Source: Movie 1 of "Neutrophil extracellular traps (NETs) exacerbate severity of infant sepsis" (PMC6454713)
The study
The authors compare sepsis in infant (2 weeks old) and adult (6 weeks old) C57BL/6 mice, and study neutrophil extracellular traps (NETs), the DNA matrix carrying granule proteins and histones that neutrophils release.

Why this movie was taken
To watch macrophages from the two ages together with NETs in culture. Macrophages were washed from the peritoneal cavity 3 days after thioglycollate injection and marked with Hoechst (blue, nucleic acid). NETs were collected from isolated neutrophils stimulated with PMA, cleared of cells, labelled with the DNA dye Sytox green (green) and added at 250 ng/mL. Left panel: adult macrophages + NETs; right panel: infant macrophages + NETs. Fluorescence is overlaid on bright field (grey); widefield high-content microscope, 40x objective. The incubation was 4 h, but the frame interval and the exact time span of the movie are not stated, and no clock or scale bar is visible in the frames supplied.

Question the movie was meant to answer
What happens to the NETs and the macrophages over time, and do adult and infant macrophages differ or not?

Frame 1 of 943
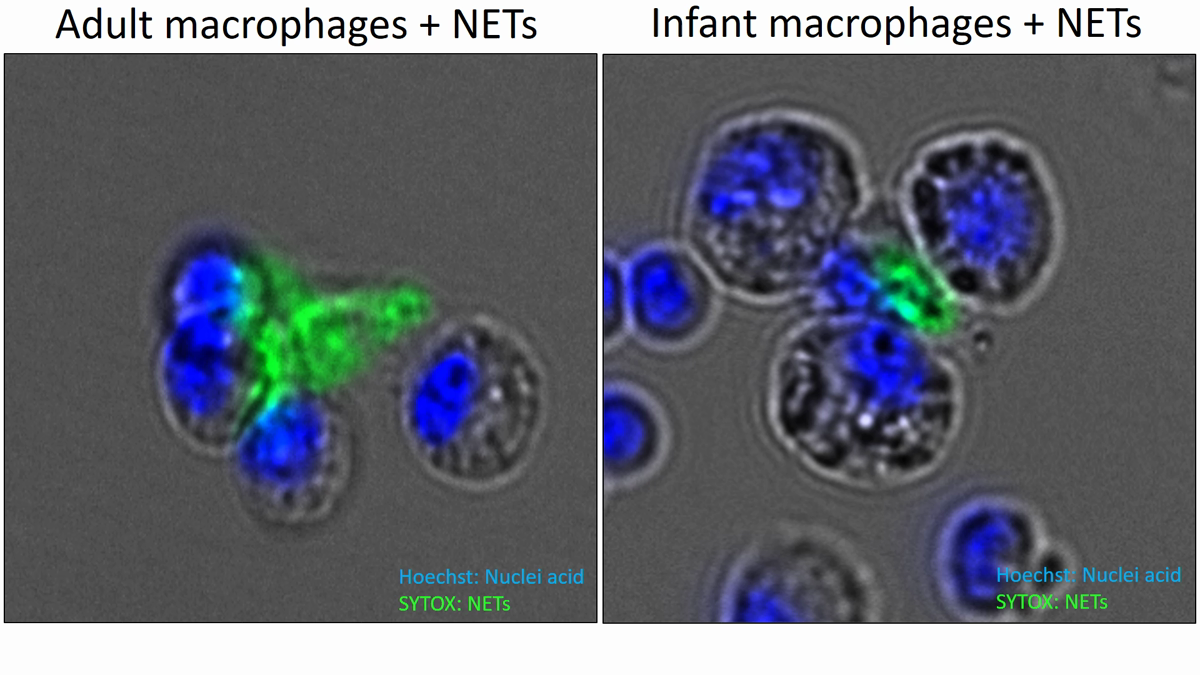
Thioglycollate-recruited peritoneal macrophages are professional phagocytes, here meeting NETs: decondensed neutrophil DNA carrying histones and granule proteases such as elastase. In other work, macrophages clear NETs by engulfing them, with DNases helping to break the DNA down outside or inside the cell, usually without much inflammation. NET histones can also damage membranes, and NETs can provoke macrophages to release DNA traps of their own. The experiment therefore asks whether the NET shrinks and enters the cells, persists, or harms them, and whether age matters. Because Sytox enters only cells with leaky membranes, new Sytox signal over a nucleus could mean macrophage death, provided free dye remains.

At the start, the NETs are still largely extracellular but already in contact with cells. Three adult cells border a spread, irregular NET whose tongue points toward a fourth, separate cell; signal overlapping the nuclei at the border could be NET lying above or below them. The infant NET is smaller and compact, wedged among three large, granular macrophages and beside a small Hoechst-positive body of uncertain identity. Most cells are rounded with bounded, Sytox-negative nuclei, so their membranes are probably intact. The two fields begin with unequal NET loads and cell sizes, which limits direct comparison.

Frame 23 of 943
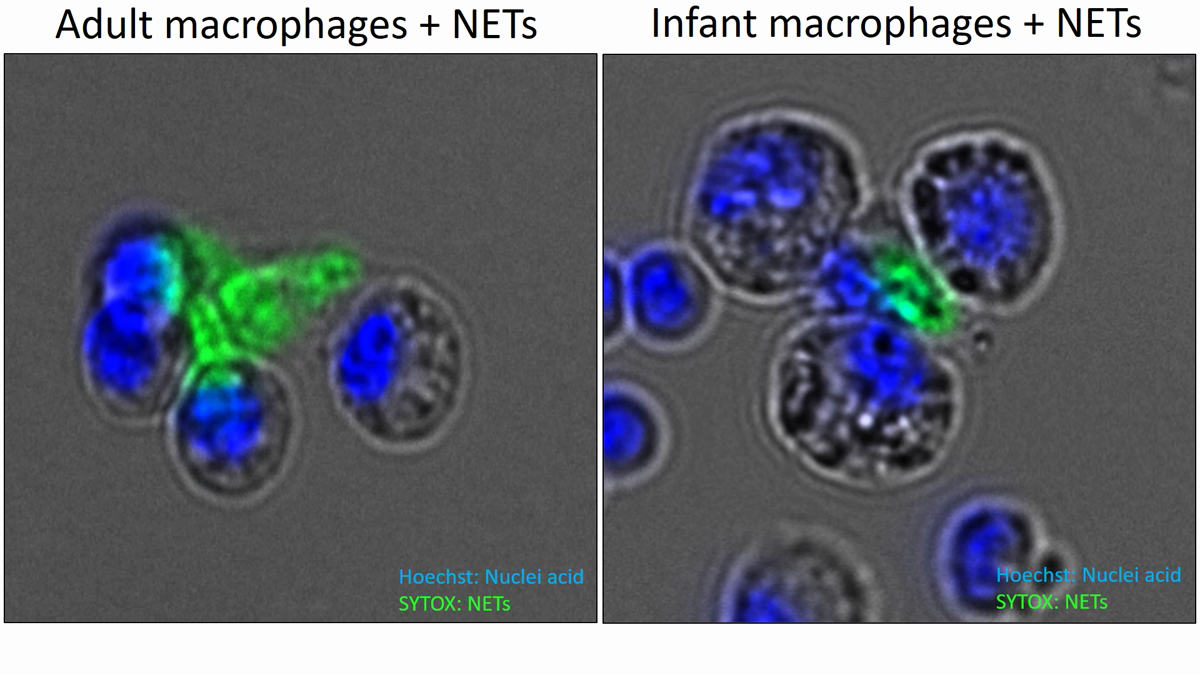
The adult macrophages hold the NET as a cohesive, tethered sheet but have not visibly cleared it yet. Cells and NET drift together, and the separate fourth cell moves almost the same way, so most of this displacement is fluid flow or stage drift, not migration toward the NET. Within that shared motion, the trio and the NET tilt slightly as a unit, suggesting loosely attached cells joined by sticky DNA. The lower cell changes most: its uneven edge becomes round and sharp, and Sytox-labelled strands now converge on its NET-facing side. Early adhesion or membrane wrapping could produce this, but so could the cell turning or coming into focus. Sytox at its nuclear edge shifts without filling the nucleus, favouring overlapping NET over membrane rupture.

The infant macrophages and NET show no visible change, even in granule position. Such complete stillness may mean this panel has not advanced, so it is not evidence that infant cells are slower.

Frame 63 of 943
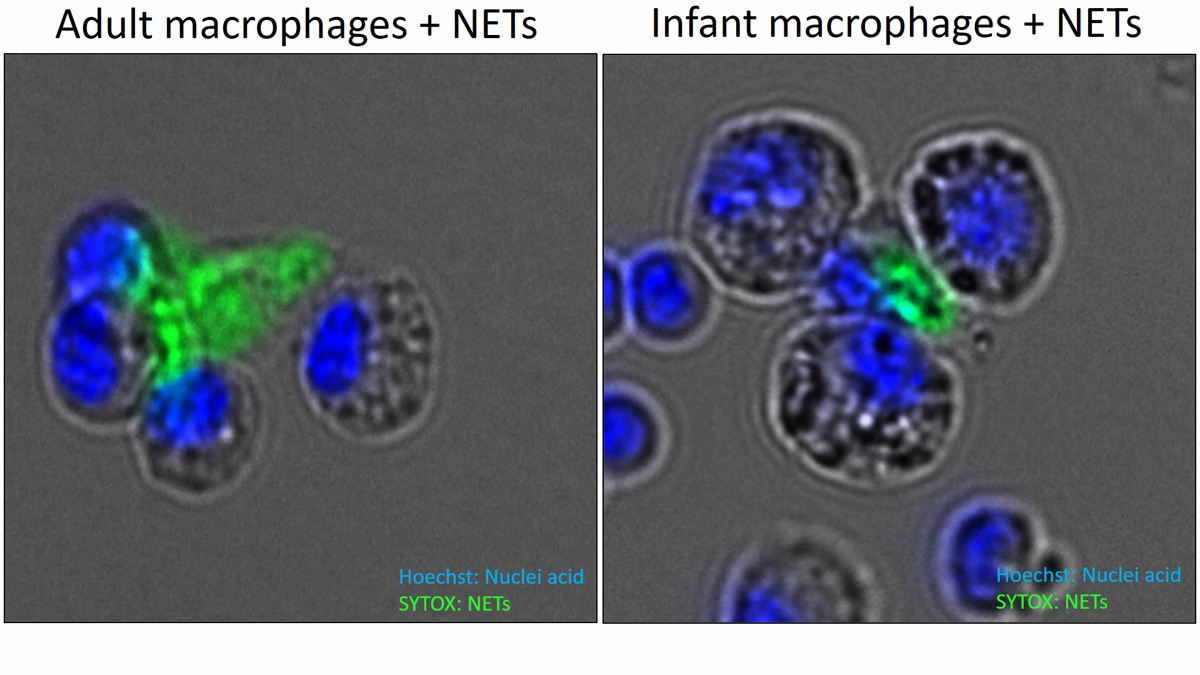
The adult macrophages stay attached to a largely uncleared NET while the cluster rearranges around it. Again the separate fourth cell shares most of the drift. Beyond that drift, the two cells flanking the NET slide apart, so nuclei that overlapped now lie clearly one above the other. The lower macrophage's nucleus comes to lie nearer the NET, leaving granular cytoplasm on the far side, and the strands between them look shorter and more knotted. Pulling by the cell's actin cortex on DNA stuck to its surface could do this, but so could the cell rolling on its tether. Its outline alternates between rounded and angular, so the rounding I noted earlier was probably a passing shape change rather than a step toward engulfment.

The NET keeps its extent and tongue, with no clear Sytox-labelled vesicles inside cells, and the nuclei do not fill with Sytox, arguing against widespread membrane rupture. The infant panel remains identical, probably still held, so no age comparison is possible.

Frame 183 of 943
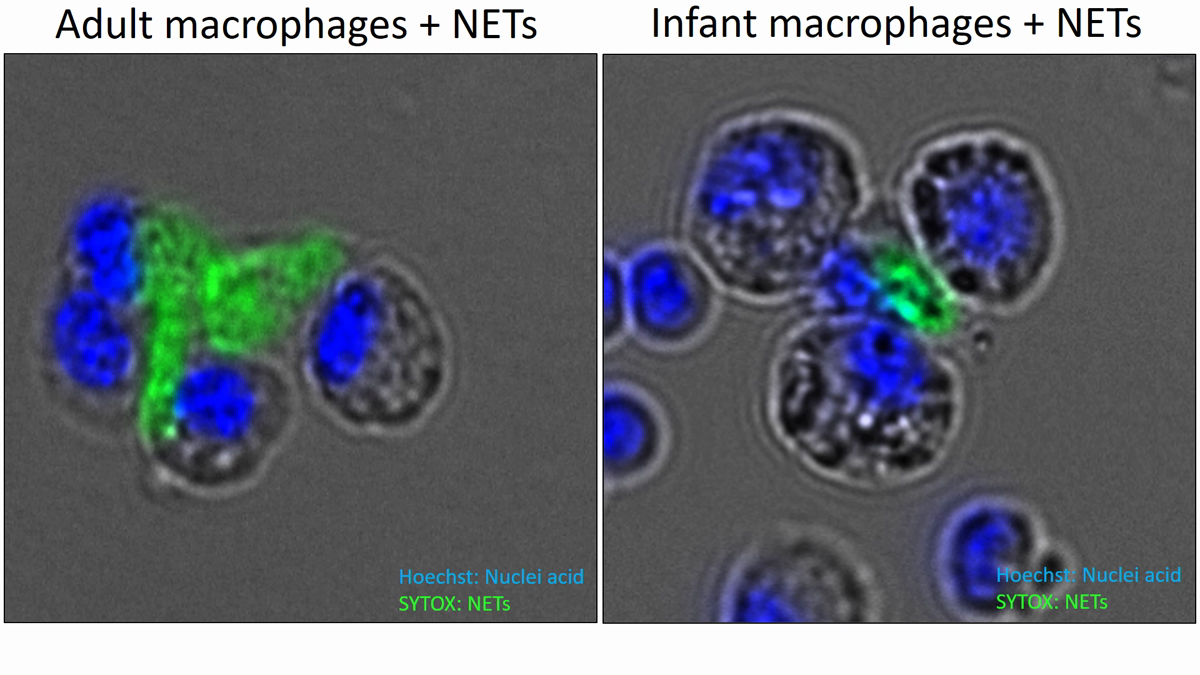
The adult macrophages are still remodelling the NET mechanically rather than clearing it. The knotted strands beside the lower macrophage open into a long band along its flank, mostly in the first half of the interval, while the rest of the NET stays a broad lobe with its tongue. The cell's nucleus moves away from the band and toward the separate fourth cell, narrowing the gap between them. Cortical pulling or rolling on sticky DNA could unfold the NET this way, but a turning cluster would also expose an edge-on sheet. The strand shortening I noted earlier was therefore not steady retraction.

A small protrusion persists where the band meets the lower cell's base, perhaps a ruffle or bleb. Nearby Sytox spots are not demonstrably internal. Sytox overlap largely leaves the lower and upper nuclei, strengthening the case for overlying NET rather than membrane rupture. The upper nucleus narrows, probably through turning or compression.

The infant panel is still unchanged.

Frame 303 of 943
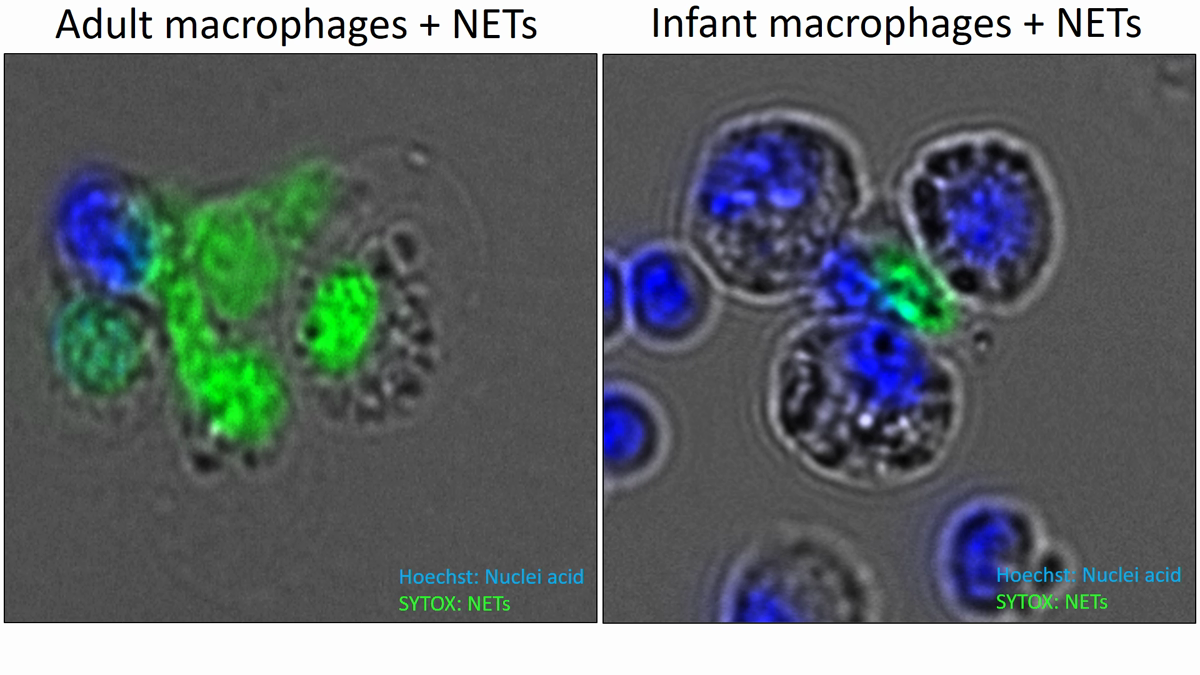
The adult macrophages begin dying by membrane rupture while the NET persists. During the long intact phase, the lower end of the NET band comes to lie inside the lower cell's bright border, which could be early uptake or simple overlap. The fourth cell meanwhile closes on the cluster until it touches the lower cell and the NET's tongue. The lower cell loses its border first; the fourth follows two images later and balloons into a thin, pale envelope around leftover granules. The fourth nucleus then brightens with Sytox slightly ahead of the lower one. A third, at the outer left, is now partly stained; the upper one keeps mostly Hoechst. Hoechst fades as Sytox rises, probably because Sytox displaces or quenches it, rather than because DNA is lost.

A faint Sytox halo appears around the two rupturing cells and disperses within about two images, so some nucleic acid probably leaks out without forming a lasting trap. Swelling with nuclei still whole fits lytic death better than classical apoptosis. In other work, free histones lyse mouse macrophages without needing gasdermin D, and added DNA is protective (PMC9224270). The NET could be the cause, but phototoxicity remains possible.

Free Sytox was evidently available, so the earlier unstained nuclei did indicate intact membranes. The infant panel remains unchanged and cannot serve as a control.

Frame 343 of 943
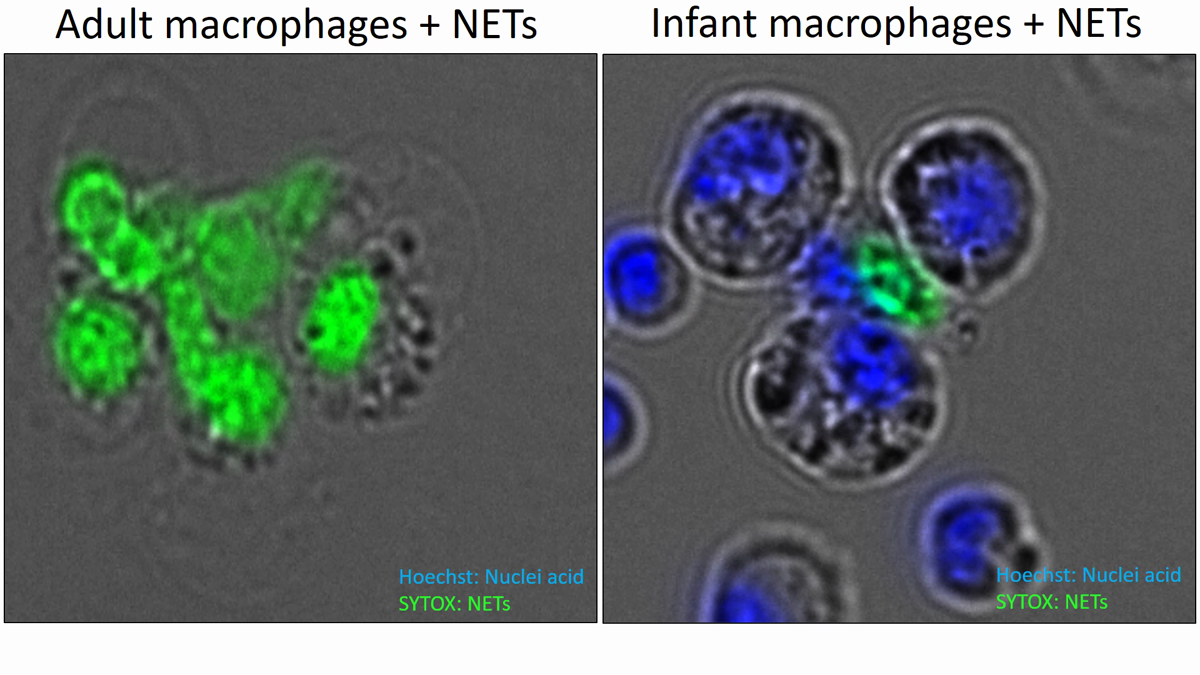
The adult macrophages complete their lytic death, leaving every visible nucleus open to Sytox while the NET remains. The outer-left nucleus brightens first. The upper one then loses Hoechst and fills with Sytox, mostly early in the interval, resolving into two touching bodies: a folded nucleus, or two nuclei. A thin, pale envelope balloons above it, as around the fourth cell, consistent with water entering through a ruptured membrane. Such swelling again favours lytic death over classical apoptosis. The spread from cell to cell fits shared exposure to toxic NET components, but cumulative light damage remains possible. The nuclei stay compact, so the DNA has not clearly been expelled as traps. After that the adult cells hardly change.

The infant cells finally move, supporting the view that this panel was held. They and their neighbours drift together, while granules in the lower macrophage rearrange and the NET becomes slightly rounder. Their nuclei still exclude Sytox, but this is early in their sequence, so it does not yet show resistance.

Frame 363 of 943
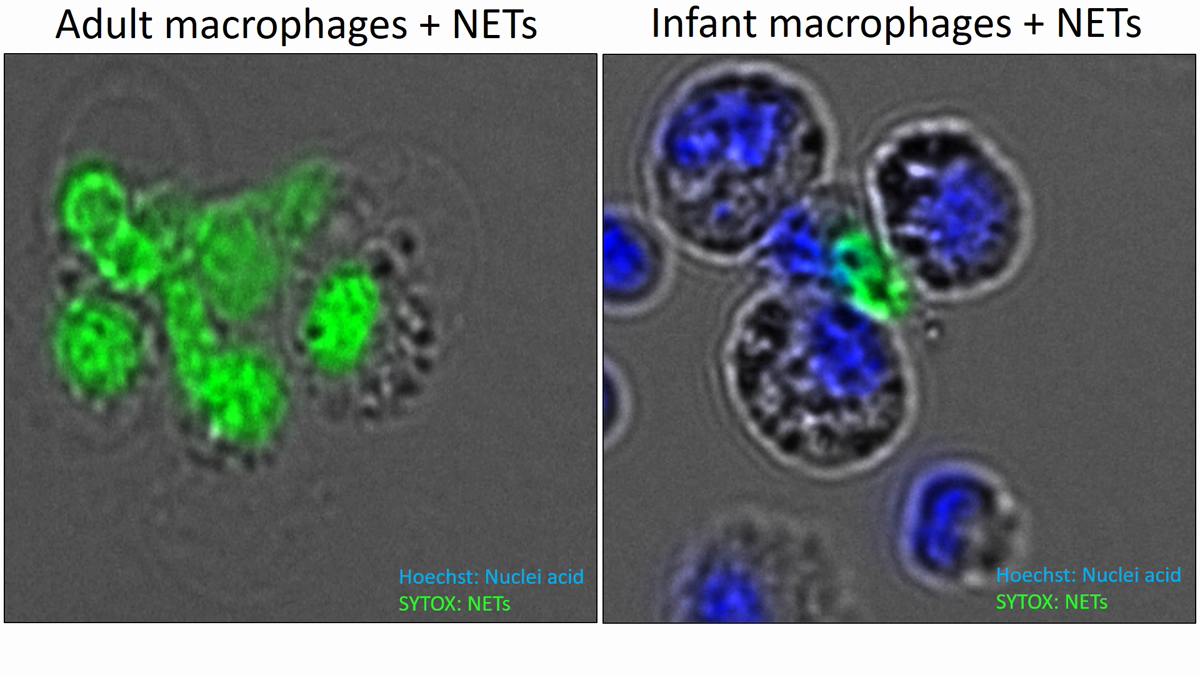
The infant macrophages keep intact membranes and a live-looking, mobile interior while they hold the NET among them. Most of the displacement is drift, since neighbouring cells outside the cluster shift the same way. Within that drift, the macrophage flanking the NET flattens along its contact side, and the lower one goes from round to tapered toward the NET, mostly early in the interval. Adhesion to sticky DNA with cortical tension could do this, though rotation or focus may contribute. Granules keep rearranging, consistent with active cytoplasm. The NET lengthens slightly along the flattened contact but is neither visibly smaller nor clearly engulfed. The Hoechst-positive body beside it still excludes most Sytox, so it may be a small intact cell or nucleus.

The adult panel is now completely unchanged, probably held at its last frame, so the stability I noted after death should not be read as a lasting end state. The sequences appear to play in turn, so these fields are not time-matched.

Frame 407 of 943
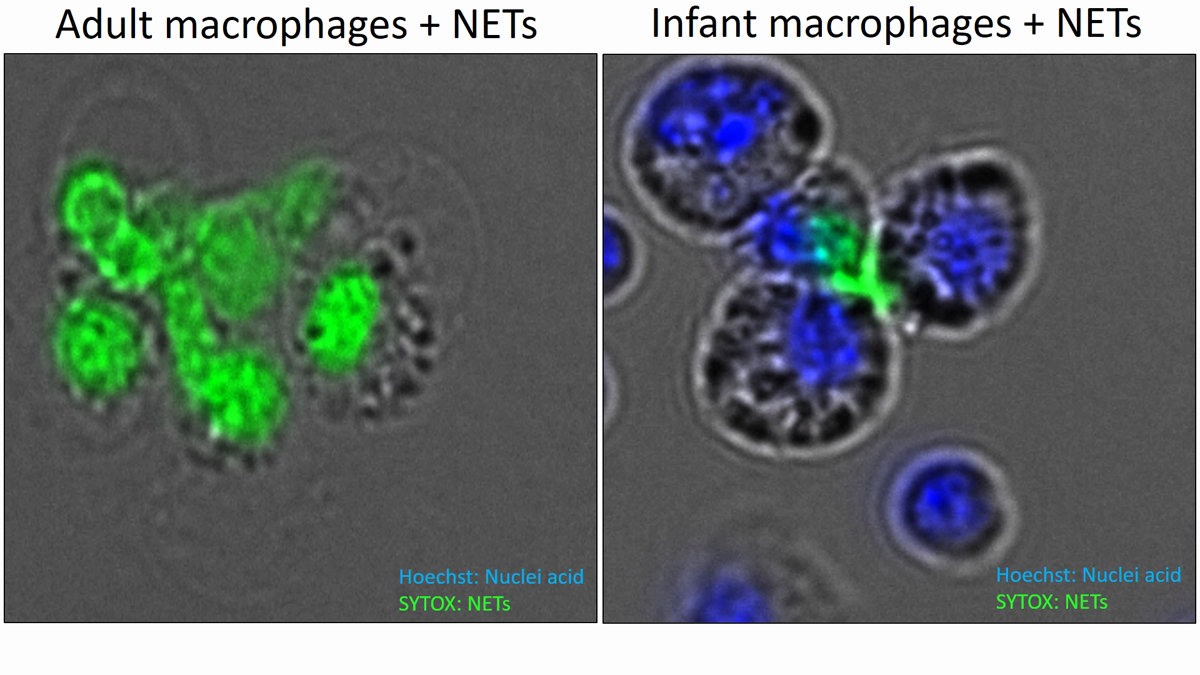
The infant macrophages remain intact and active while they pull the NET into a new shape, and the flanking one begins to vacuolate. Beyond the shared drift, that cell swings away from the upper cell and along the NET toward the lower one. Its long flat face is reduced and the lower cell rounds up, so the flattened and tapered contacts I noted earlier were not stable adhesions. Large dark vacuoles gather along the flanking cell's far margin, while smaller ones ring the lower cell. Swollen endosomes or lysosomes, macropinosomes or lipid droplets would all look like this; it may be uptake or early stress.

Much of the NET gradually draws out into a bright, branched strand at the junction of these two cells, as expected if sticky DNA is stretched by cortical pulling or by cells rolling past each other. The rest stays beside the Hoechst-positive body as a dimmer, rounded patch still touching the strand. A pale outline encloses both, supporting a smaller fourth cell. It may be engulfing NET, but overlying DNA or Sytox entering part of a leaky nucleus would look similar.

In the upper macrophage, a compact, brighter Hoechst body emerges over the paler nucleus: perhaps a second nucleus, an engulfed cell or an overlying one. The three large nuclei still exclude Sytox. NET clearance is not evident. The adult panel is unchanged.

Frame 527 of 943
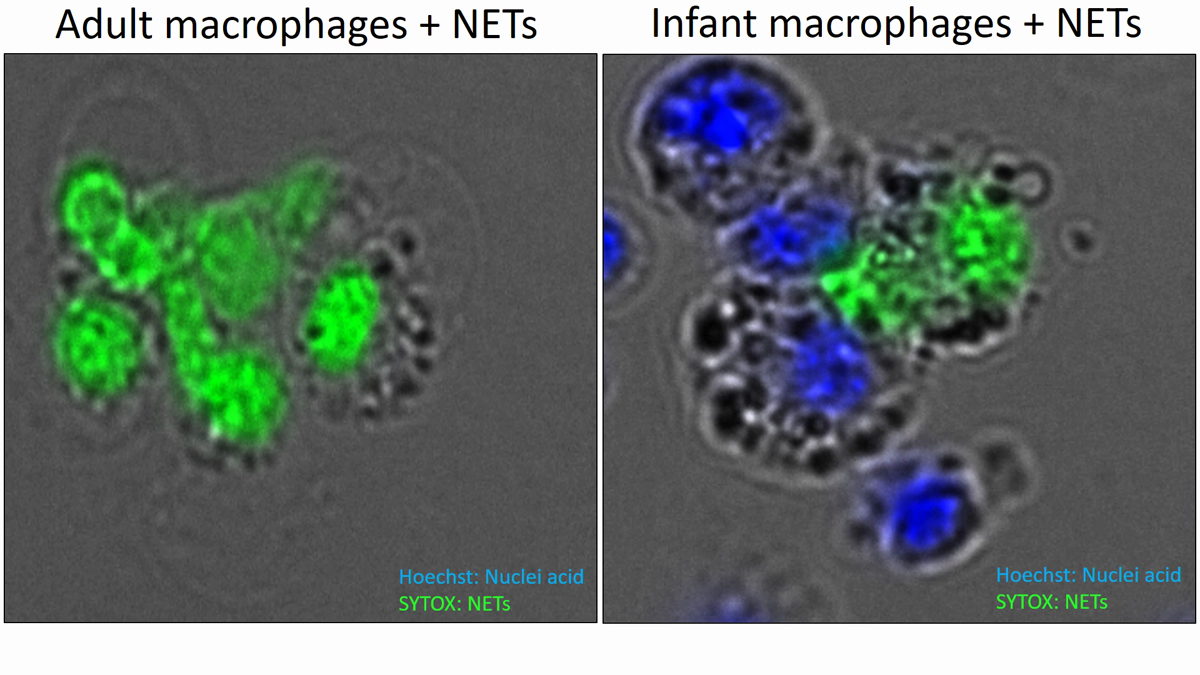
An infant macrophage appears to take up the NET and then dies by membrane rupture. The flanking cell first draws the strand onto its edge, where the DNA loops around dark vacuoles; the whole mass then comes to lie within its outline as a rounded, granular patch. This sequence suggests phagocytosis, although widefield imaging cannot exclude NET lying over the cell. The NET is not consumed: its stained area is, if anything, larger than at the start of the interval. The lower part of the cell's border breaks up before its nucleus abruptly exchanges Hoechst for Sytox, with blebs at the margin and a faint Sytox halo that fades within a few images, as if soluble nucleic acid escaped. Ingested histones or proteases could injure it from within, but surface contact or light damage could too.

The small fourth cell gives up its Sytox patch and keeps a Hoechst-stained nucleus, so my suggestions that it was leaking or engulfing NET now look unlikely. The lower macrophage's vacuoles coarsen. Late on, a separate cell without visible NET distorts and blebs, and one at the field's edge begins to lose Hoechst, pointing to a diffusible toxin or general stress. The nuclei of the lower macrophage and the blebbing cell still exclude Sytox. Infant cells are therefore not simply resistant. The adult panel is unchanged.

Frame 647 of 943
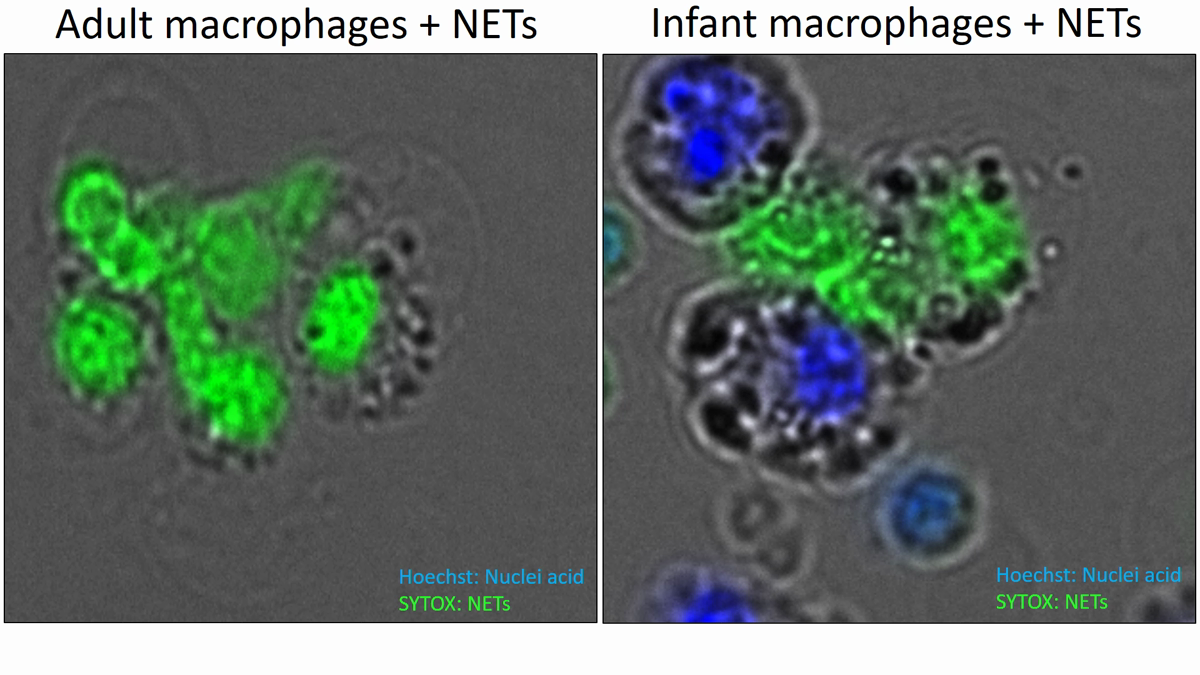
Membrane failure spreads among the infant cells, first gradually at the field's edge and then abruptly in the small cell at the NET, while the two large macrophages beside it stay intact. A cell at the edge without visible NET leads: its Hoechst fades and its Sytox climbs steadily through the first half of the interval, before the small cell fails. The separate blebbing cell becomes smooth and round, then later fades in the same slow way as faint Sytox appears. Partial permeability is likely, again suggesting diffusible NET components or light stress rather than uptake alone.

The small cell holds its Hoechst for most of the interval, dims, and then fills with Sytox over about three images. Its stained DNA area grows by about a third, so the nucleus has probably swollen or loosened on lysis. It now merges visually with the NET, but DNA release as a trap is not established.

The upper and lower macrophages still exclude Sytox despite touching this DNA, though the lower one's vacuoles grow larger, perhaps by fusion. The NET on the dead flanking cell persists, so its apparent uptake did not lead to clearance. The adult panel is unchanged.

